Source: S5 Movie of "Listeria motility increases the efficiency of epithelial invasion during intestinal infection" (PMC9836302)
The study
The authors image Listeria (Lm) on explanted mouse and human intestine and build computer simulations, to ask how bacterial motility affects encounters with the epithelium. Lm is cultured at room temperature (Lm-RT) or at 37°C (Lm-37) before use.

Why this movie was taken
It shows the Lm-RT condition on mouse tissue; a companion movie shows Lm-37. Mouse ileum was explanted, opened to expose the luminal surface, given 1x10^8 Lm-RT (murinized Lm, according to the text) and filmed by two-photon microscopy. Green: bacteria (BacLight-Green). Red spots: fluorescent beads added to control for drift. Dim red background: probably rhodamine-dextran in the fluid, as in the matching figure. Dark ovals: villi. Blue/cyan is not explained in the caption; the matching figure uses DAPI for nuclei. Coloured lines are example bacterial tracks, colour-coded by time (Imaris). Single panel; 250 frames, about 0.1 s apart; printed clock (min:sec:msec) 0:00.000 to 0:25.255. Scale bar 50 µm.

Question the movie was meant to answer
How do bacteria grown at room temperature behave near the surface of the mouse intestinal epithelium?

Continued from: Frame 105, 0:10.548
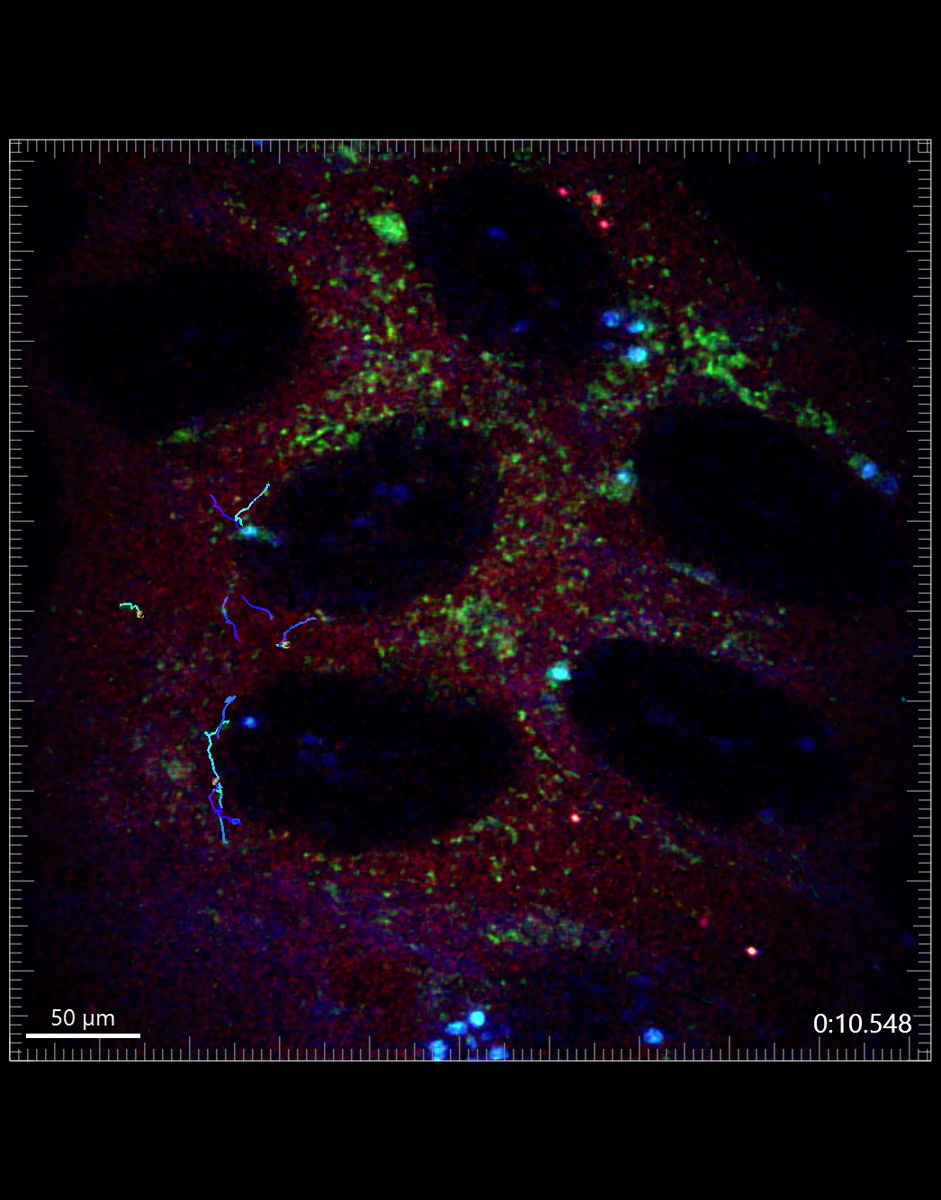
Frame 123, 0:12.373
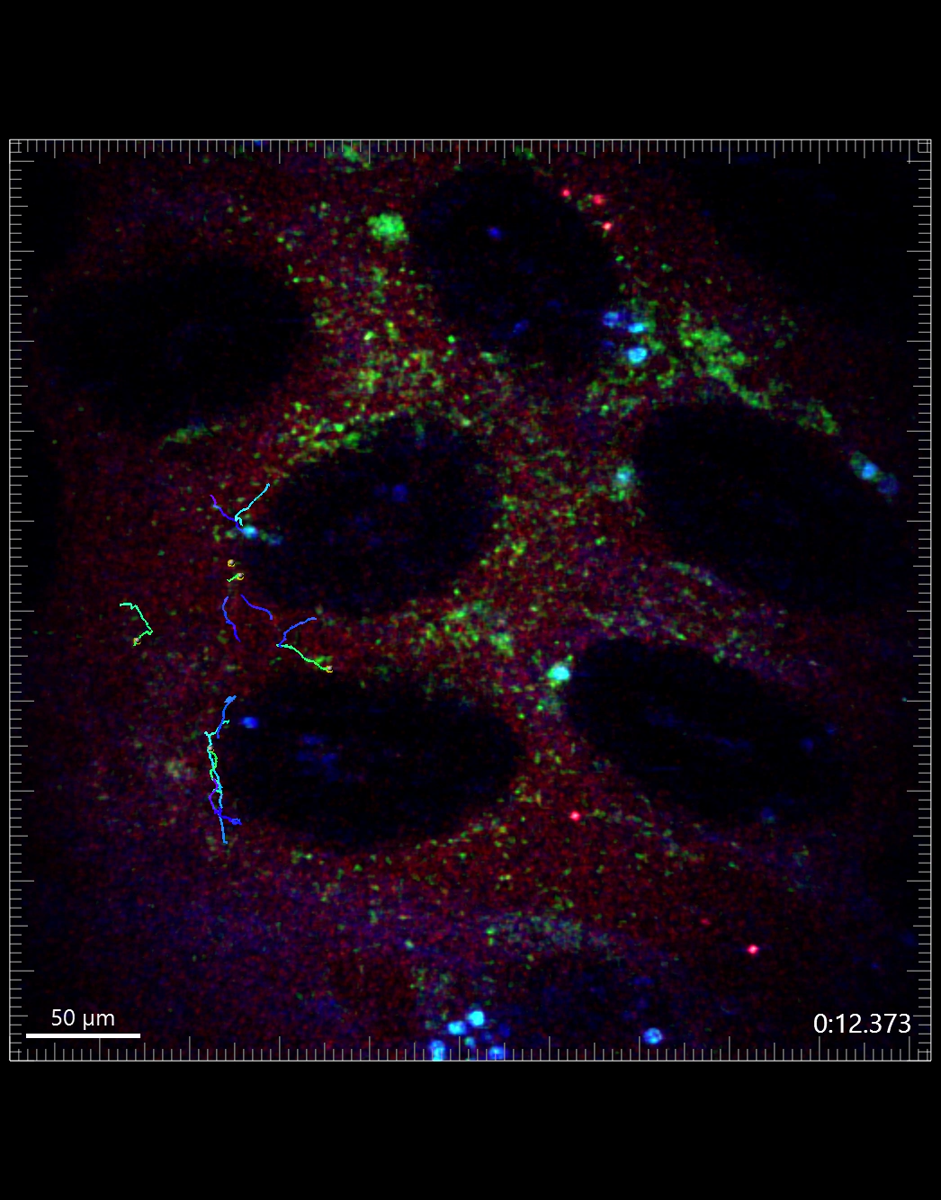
The Lm-RT swim as well in the open channel as along the epithelium, and one run now carries a bacterium from channel to villus. Between the two left-hand villi, a newly tracked bacterium swims fairly straight for about 23 µm in 1.8 s and ends at or close to the upper margin of the lower villus. The open-channel swimmer on the left goes about 10 µm, turns through roughly a right angle, then covers another 8 µm. Collision with mucus or a flagellar reorientation could produce the turn, which brings it no closer to a villus.

On the left flank of the lower-left villus, another tracked swimmer retraces about 16 µm of the path used by earlier bacteria. Repeated use fits the villus surface guiding swimmers, though example tracks may have been chosen there. Two more tracks have just begun beneath the middle-left villus's edge body, too short to interpret.

Beads move 2 µm or less, and no tracked bacterium visibly attaches.

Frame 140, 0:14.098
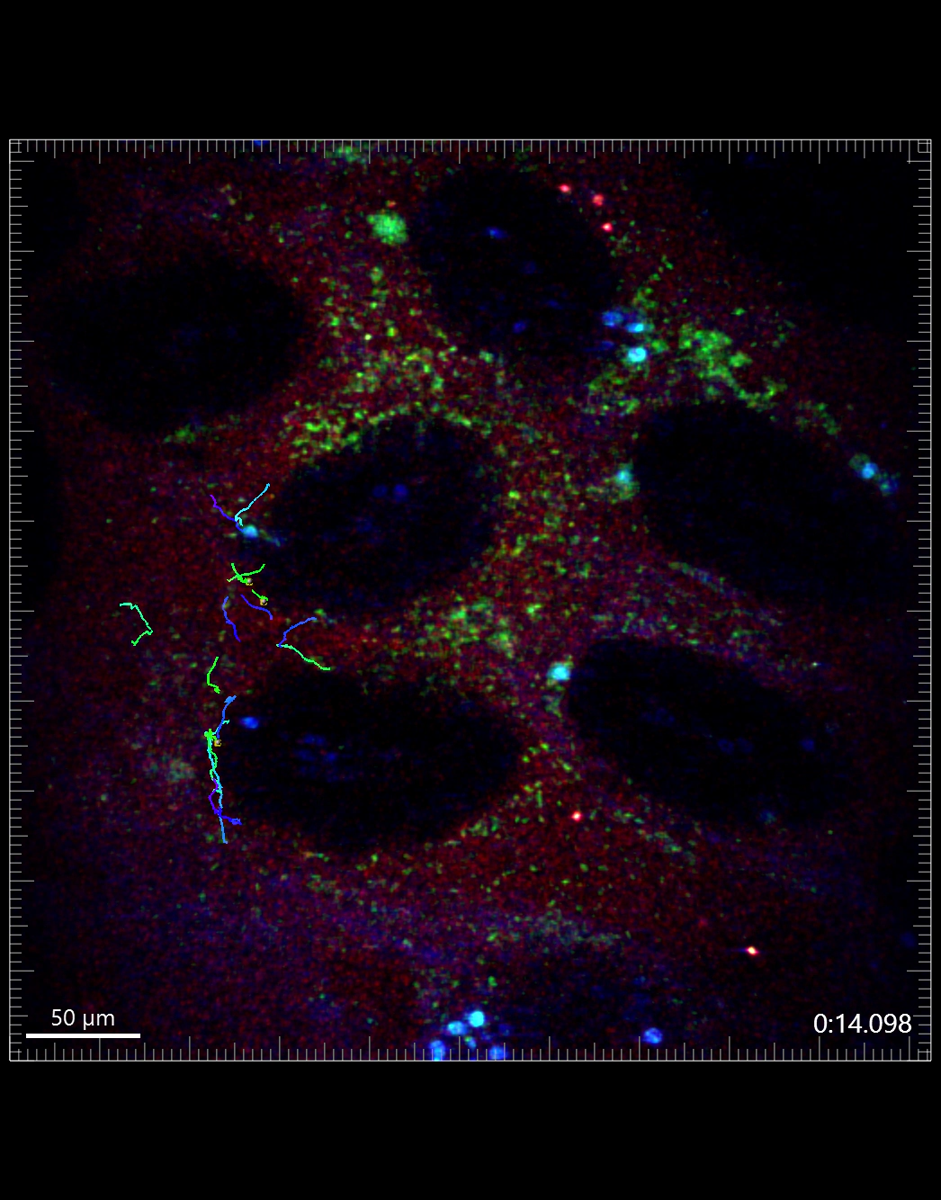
The Lm-RT keep exploring villus flanks, and the two tracks just begun beneath the edge body prove to be swimmers on crossing paths. One runs about 17 µm from the channel to the margin of the middle-left villus, ending there by about 13.2 s after moving at roughly 15 µm/s. The other travels about 10 µm obliquely along the same flank, and a third tracked bacterium joins just beyond it, covering about 8 µm. None heads for the edge body, which weakens the idea that it attracts nearby swimmers.

On the lower-left villus, the retracing bacterium advances about 8 µm, dwells for a little over a second from about 12.8 s, then begins to shift inward. An earlier swimmer paused at this same spot, so mucus or surface shape may slow bacteria here; lasting adhesion is unproven. Above it, another bacterium swims about 18 µm from the channel toward this villus, bending sharply near the end and hovering for about half a second before its track ends. Beads and large clumps barely move, so the tissue is still; the crossing and diverging paths are what point to propulsion.

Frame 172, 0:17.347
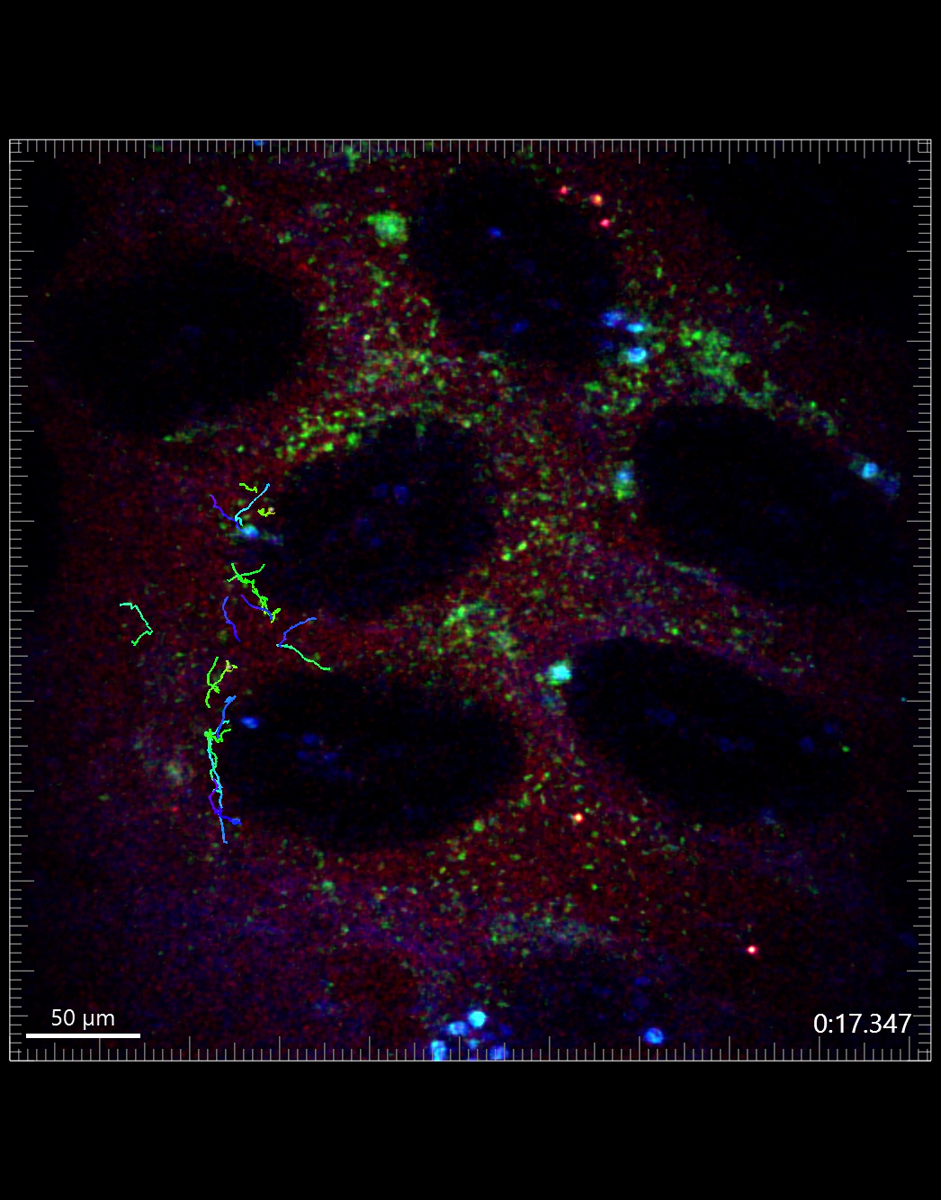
The Lm-RT alternate long runs with stretches of local dwelling beside the epithelium. Under the middle-left villus, two tracked bacteria continue along the margin away from the edge body. One adds about 14 µm at only about 5 µm/s, and the other about 8 µm before hooking back, so their paths now form a nearly continuous line along this flank. In the channel below, a new swimmer covers about 20 µm in 2 s away from the lower-left villus and crosses an earlier path before turning tightly near the end. Nearness to a villus therefore does not commit a swimmer to staying there.

Two newly tracked bacteria beside the upper flank of the middle-left villus travel less far. One moves about 8 µm, and the other loops within about 7 µm next to the margin for some 3 s. On the lower-left villus, the bacterium that had dwelt leaves its spot and moves about 8 µm inward to the border of the dye-free villus, where its track ends by 14.9 s. An earlier swimmer paused at the same spot and then turned inward on nearly the same path, toward the body at this end of the villus. Surface shape or mucus could steer both; so could chance and track selection. Mucus, surface hydrodynamics or brief adhesin contacts could also hold the local dwellers, and motion out of the plane would shorten tracks. Beads and large clumps stay put, and no stable attachment is demonstrated.

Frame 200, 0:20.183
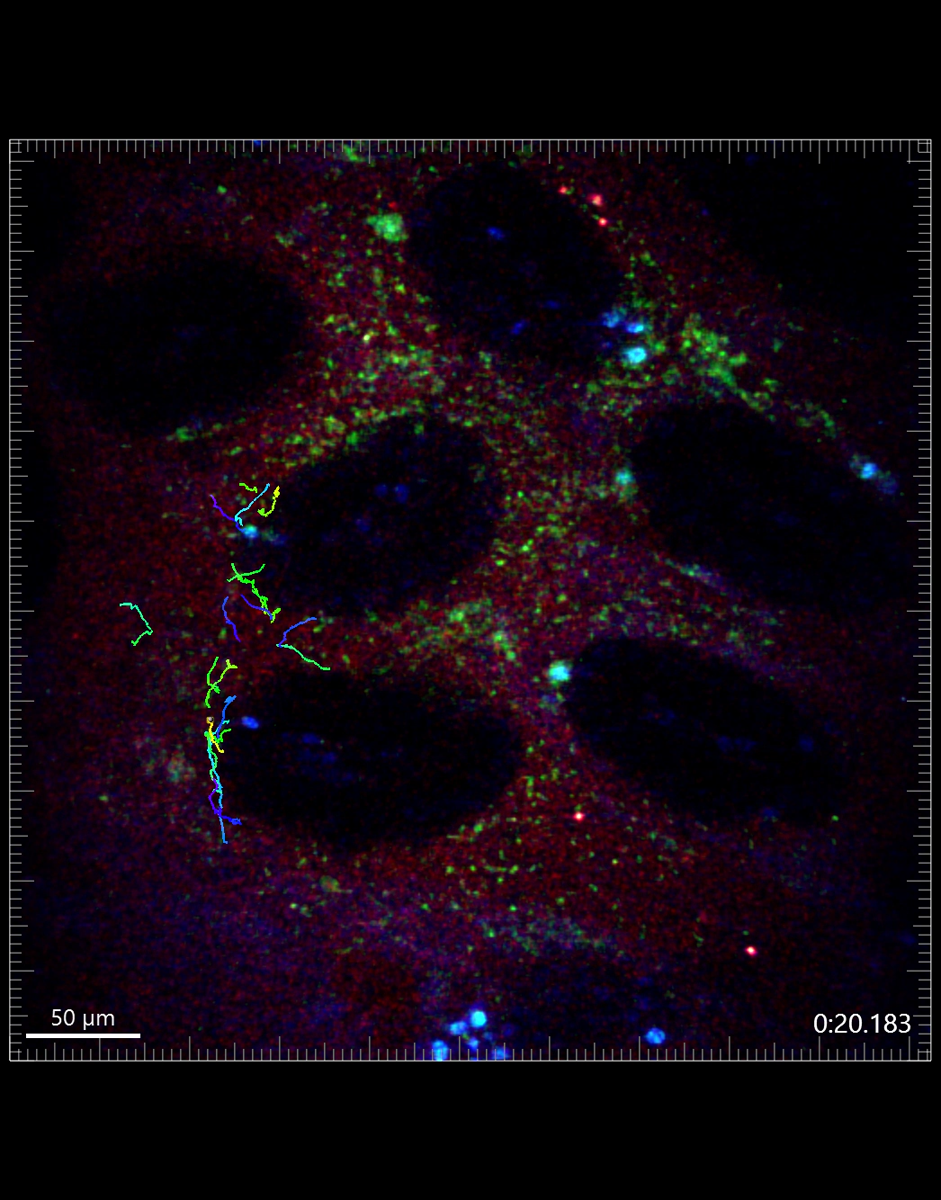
The Lm-RT near the epithelium can dwell, move on and dwell again, so a pause here need not mean adhesion. The bacterium that had looped beside the upper flank of the middle-left villus straightens out and moves about 12 µm along the margin away from the edge body, most of it by 18 s. It then hovers for about a second, within about 3 µm of the villus border, until its track ends near 19.4 s. Its release from the first site favours reorientation, transient mucus trapping or weak surface contact over firm receptor binding, although the movie cannot tell these apart. In cell culture, *Salmonella* swimming near surfaces likewise makes transient stops, often at raised obstacles (PMC3406100).

On the left flank of the lower-left villus, another tracked swimmer appears around 19 s at the villus border and covers about 15 µm through the spot where earlier bacteria paused. It moves outward and up the flank. Repeated traffic here still fits surface guidance, with the caveat that tracks were selected. In the channel above, the tightly turning swimmer progresses only a few micrometres before its track ends.

Clumps and edge bodies stay trapped while individual bacteria in the channels rearrange.

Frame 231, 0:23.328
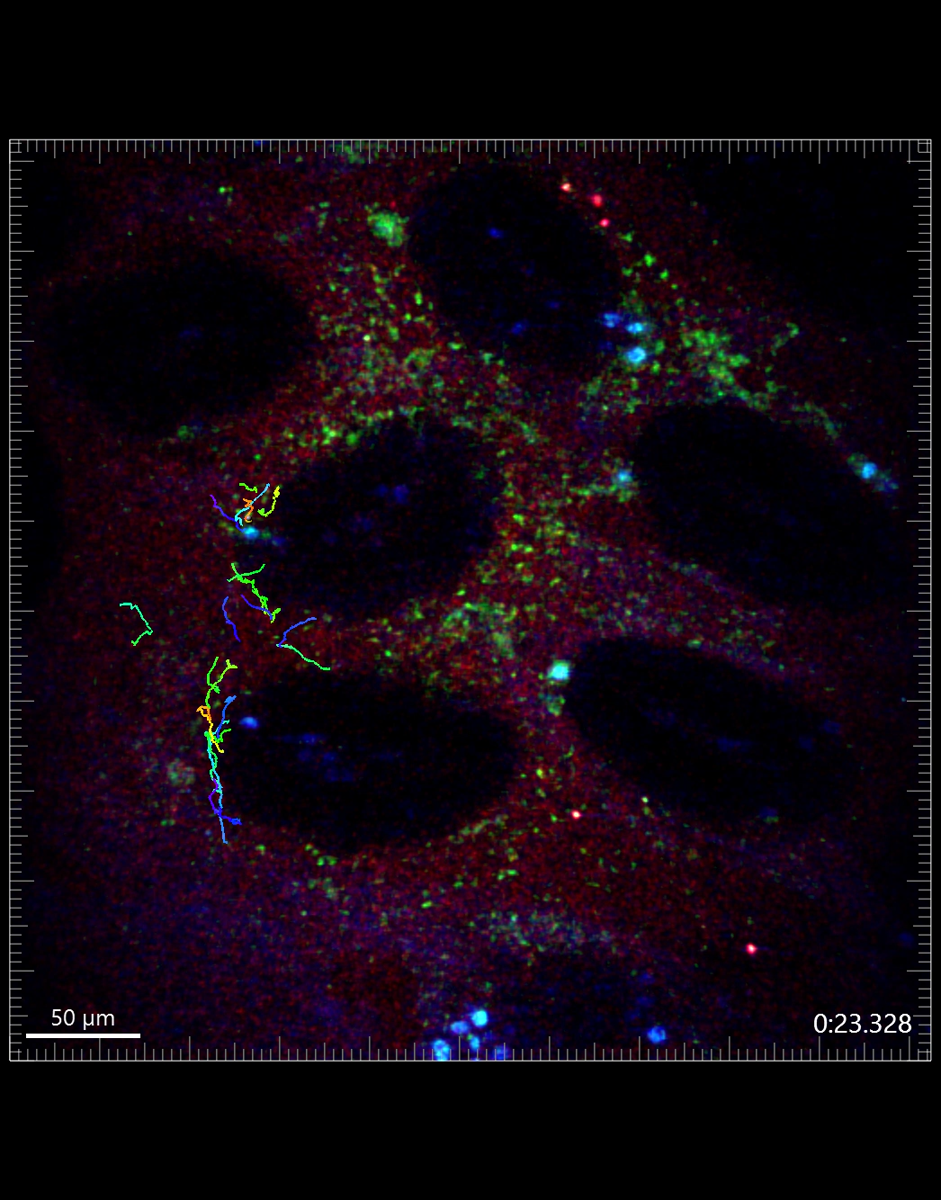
The tracked Lm-RT now move mostly in short, confined paths near the epithelium rather than long runs. On the left flank of the lower-left villus, the most recently tracked swimmer veers about 7 µm up and away from the villus by roughly 20.8 s, then turns back inward from about 21.3 s and retraces part of its path before its track ends near 22 s. Leaving the margin and returning within about a second fits frequent reorientation or collision with mucus; neither turn shows capture by a receptor.

Beside the middle-left villus, a newly tracked bacterium appears around 21.4 s, lingers for about a second, then moves some 8 µm toward the bright edge body along a crooked path. By 23.3 s it is about 5 µm from the body's centre, close to its border. It is the third example to come close to this body, which keeps local capture possible, but contact is not resolved and the tracks were selected.

Beads shift only about 1-2 µm in this interval. Clumps stay trapped while individual bacteria in the channels still rearrange, so motile and immobilised populations persist together.

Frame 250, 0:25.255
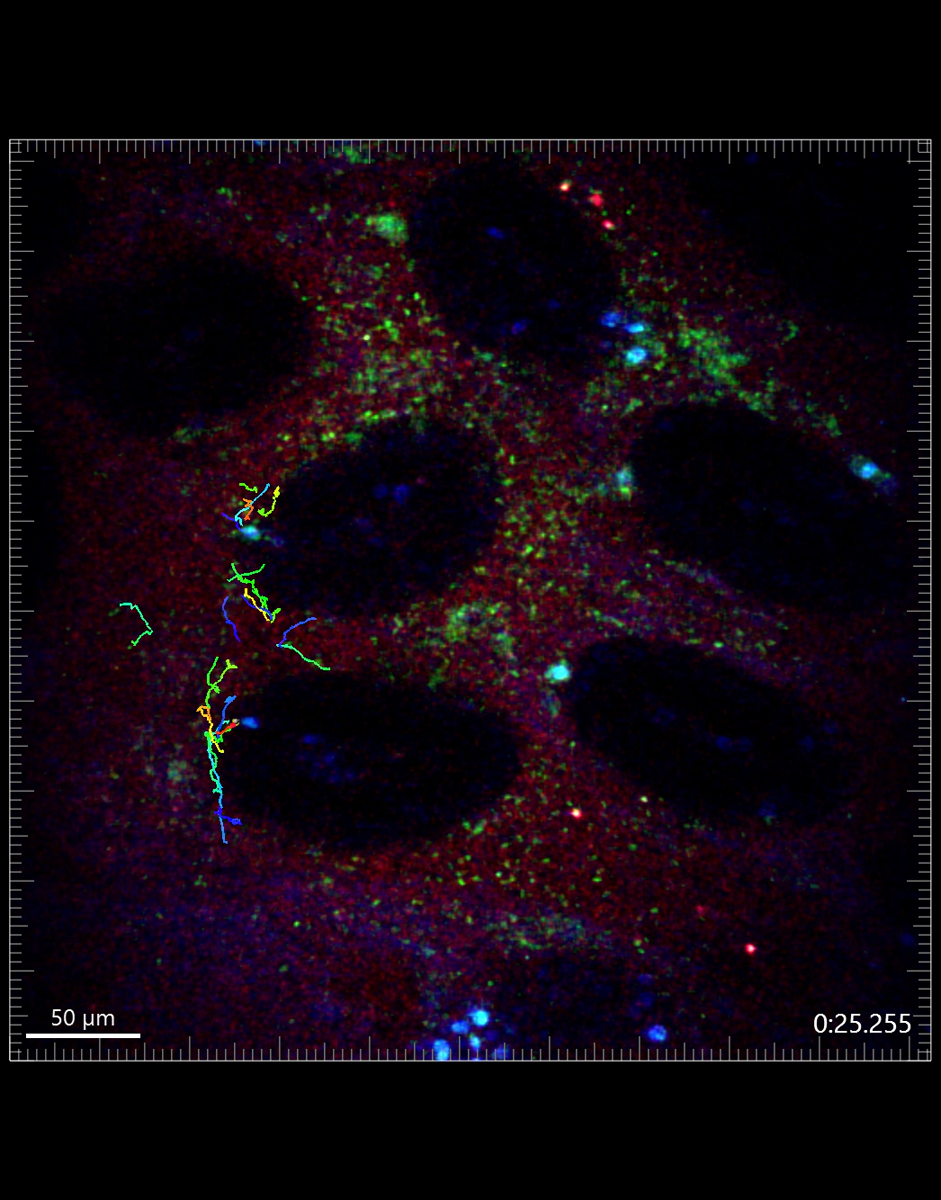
The Lm-RT end the movie still swimming along and toward the epithelium. From about 23.6 s, a newly tracked bacterium covers about 18 µm in roughly 1.5 s under the middle-left villus, heading away from the edge body and reusing a flank earlier swimmers followed. From about 23.7 s, another moves about 10 µm inward from the much-used flank of the lower-left villus, apparently toward a probably DAPI-stained body at its tip. It is the third tracked bacterium to turn inward from nearly the same spot, which suggests that the local surface or mucus steers swimmers there, though tracks were selected. Its path ends at the villus border a few micrometres short of the body, so contact is not shown. The crooked path near the other edge body hardly extends. The earliest trails vanish, probably because the track display drops old positions, not because bacteria detach.

Beads shift about 2 µm or less and clumps stay trapped. Over 25 s, flagellar swimming gives Lm-RT repeated close passes along villi, a plausible way to increase encounters. Stable attachment remains unproven, and showing that motility matters requires the Lm-37 comparison.

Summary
Mouse ileal villi exclude the luminal dye, leaving fluid channels, probably with some mucus, through which Listeria must travel to reach enterocytes. In other work, Listeria makes flagella at room temperature and largely represses them at 37°C (PMC3150276), so Lm-RT should arrive able to swim. From 0 to 5.6 s, tracked bacteria run about 10-20 µm through channels and along villi, often at 7-20 µm/s and in different directions. Between 5.6 and 10.5 s, one travels about 60 µm along the lower-left villus and ends at its border, while another ends at the bright body beside the middle-left villus. By 17.3 s, swimmers have crossed channels in both directions, and several have dwelt at villus margins for about 1-3 s. Some then move on, either along the margin or inward to the villus border. New runs continue to 25.3 s. Beads barely shift, which argues against tissue drift. If they are stuck, they cannot exclude flow. Better evidence for flagellar propulsion is that bacteria swim in opposite directions at the same time, and that the untracked bacteria show no shared drift above about 1 µm/s yet lose most of their arrangement within half a second. Large clumps stay in place throughout, probably trapped.

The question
Room-temperature-grown Listeria swim actively near the mouse epithelium. Individuals run along villus margins, turn, approach, pause and sometimes leave. The movie answers the question partly. Simultaneous opposed runs at 3.0-3.8 s, and again at 7.1-7.7 s, show motility; the margin-following path and approach to the edge body at 10.5 s show close passes; the accumulated tracks at 17.3 and 25.3 s show repeated use of the same flanks. Stable attachment and invasion are not shown. Tracks are selected examples from a sparsely populated area, and a thin optical plane shortens them, so they cannot give the motile fraction or encounter rate. In the companion Lm-37 movie, bacteria mostly share a slow drift of about 1 µm/s with the beads and keep their arrangement much longer, as expected without swimming. That supports motility here, but the fields differ in bacterial density and layout, so it does not measure encounters. Testing that motility increases encounters needs matched encounter counts, ideally with flagellar mutants.

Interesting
1. Several swimmers reuse the left flank of the lower-left villus (3.9-25.3 s). Hydrodynamic or steric trapping could guide them along the epithelium; on flat culture surfaces, Listeria grown at 22°C swims near the surface at a median of about 20 µm/s (PMC10470941). Confidence is low to moderate because tracks were selected. Tracking every bacterium in 3D, with and without mucus and with a non-motile flagellar mutant, would test this.

2. Two bacteria dwell at a shared spot on that flank (about 8.4-9.1 s and 12.8-14.0 s), then both turn inward to the villus border near a probably DAPI-stained body, and a third turns inward there after 23.7 s. Local mucus, surface shape or weak adhesion could slow and steer them; near-surface Salmonella also stops transiently at raised obstacles (PMC3406100). I am moderately sure of the slowing and turning, unsure of the cause. Mucin labelling, mucolytic treatment and InlA-deficient bacteria could separate these explanations.

3. Two tracked swimmers end at the middle-left edge body (about 2.3 and 8.8 s), and a third comes close to its border by 23.3 s. Shed or dying cells exposing E-cadherin might capture bacteria, but nearby swimmers also pass by. Confidence is low. Caspase and accessible-E-cadherin staining, longer 3D imaging and comparison with InlA mutants would test this.

